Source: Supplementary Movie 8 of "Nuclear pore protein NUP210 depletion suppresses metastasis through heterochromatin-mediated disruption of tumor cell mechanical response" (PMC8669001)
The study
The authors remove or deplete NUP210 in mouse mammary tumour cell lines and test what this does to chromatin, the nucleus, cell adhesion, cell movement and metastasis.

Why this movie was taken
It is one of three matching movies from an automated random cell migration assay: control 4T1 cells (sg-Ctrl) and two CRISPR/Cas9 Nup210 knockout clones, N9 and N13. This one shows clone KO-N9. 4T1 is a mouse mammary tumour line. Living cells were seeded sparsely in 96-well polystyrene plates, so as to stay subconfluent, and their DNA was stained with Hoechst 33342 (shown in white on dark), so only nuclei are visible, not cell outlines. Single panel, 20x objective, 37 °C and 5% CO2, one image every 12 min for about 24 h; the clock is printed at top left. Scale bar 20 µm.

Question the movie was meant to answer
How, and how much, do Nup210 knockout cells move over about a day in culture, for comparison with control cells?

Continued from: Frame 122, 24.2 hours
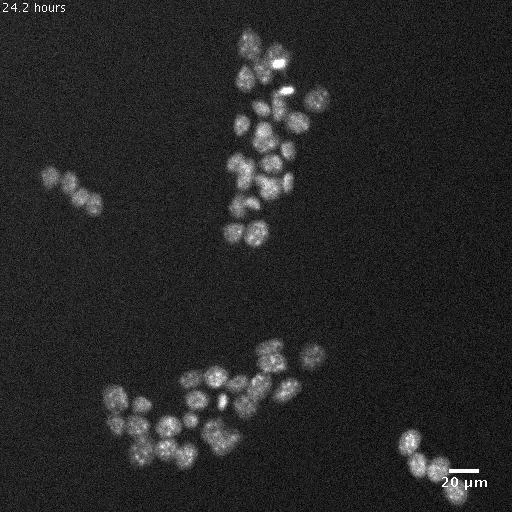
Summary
4T1 cells lacking NUP210 live here as small, probably cadherin-linked groups. Crawling is probably driven by actin, integrins and myosin, with junctions that slip without letting go, though only Hoechst-stained nuclei are visible. After an early shared stage shift, cells turned around neighbours, sheared past one another and overtook each other (0.6–6.6 h). Some cells lagged behind their group and later rejoined it. Sparse 4T1 cells are known to trail membrane tethers that limit their departure (PMC5862898), which would fit but cannot be seen here.

From 7.0 h cells entered mitosis. A wave swept the two large groups at about 11–13 h, and more divisions followed until 24.2 h. Chromosomes segregated quickly and nuclei re-formed, so these cells do not need NUP210 to divide. About 11 divisions in the chain and 12 in the larger group roughly doubled them, from about 12 and 10 nuclei to over 20 each. The isolated pair became four, and the small cluster stayed at four. The chain's undivided tail nucleus grew from about 125 to 155 µm² between 2.4 and 12 h while its total Hoechst signal stayed nearly constant after 3.6 h, so its dimming mostly reflects spreading or growth rather than bleaching. The larger group stretched and shortened repeatedly, but all four groups were still recognisable at the end, and no cell clearly dispersed.

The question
Knockout cells move actively but locally, reverse often and differ widely in speed. Many shift about 5–15 µm per hour in their active phases, and some hold within 2–3 µm; after 3.6 h the median displacement over one hour is about 4 µm. The fastest sustained crawl covered about 38 µm in 1.4 hours (3.6–5.0 h).

Net travel is small: comparing 3.6 with 24.2 h, the groups' centres move by about 23 µm or less, the chain most. Reversals at 5.0–6.6 and 9.0–10.6 h, and the intact groups at 24.2 h, show this best.

Followed in the same way, cells of the other knockout clone (N13) also have a median one-hour displacement of about 4 µm, and sg-Ctrl cells about 6 µm, with nuclei spaced wider (about 21 µm to the nearest neighbour, against 14 here and 19 in N13). This suggests slower movement without NUP210, but it compares one field per line, crowding differs, overlapping nuclei merge and divisions interrupt tracks. Contact between cells also limits this as a test of single-cell migration. Replicate fields would be needed to settle it.

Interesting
1. Cells at group ends often slip inward as they enter mitosis, by about 15–22 µm at 11.8, 16.2, 23.0 and 24.2 h. It is not universal: the outer-edge cell dividing at 8.2–8.4 h kept its place. Mitotic cells are known to reduce substrate adhesion while strengthening adhesion to neighbours (PMC10104879), which could explain this; a recoiling tether could too. I am fairly confident of the association, less of the cause. Imaging paxillin and E-cadherin, then blocking E-cadherin, would test it; controls would show whether it depends on NUP210.

2. Divisions cluster in time within groups, while the small cluster never divides. Shared ancestry or local conditions could set cell-cycle phase. The pattern is clear, but four groups are too few to exclude chance. FUCCI reporters with lineage tracking before imaging would separate these explanations; unstained or low-light cultures would check for Hoechst phototoxicity.

3. The larger group cycles between stretching and contraction: about 135 µm at 15.4 h, 90 at 18.4 and 140 at 24.2. The 16.8–17.2 h retreat came after chromatin had decondensed, suggesting group-wide actomyosin tension. I am moderately sure. Traction-force imaging and myosin inhibition would test this, again alongside controls.

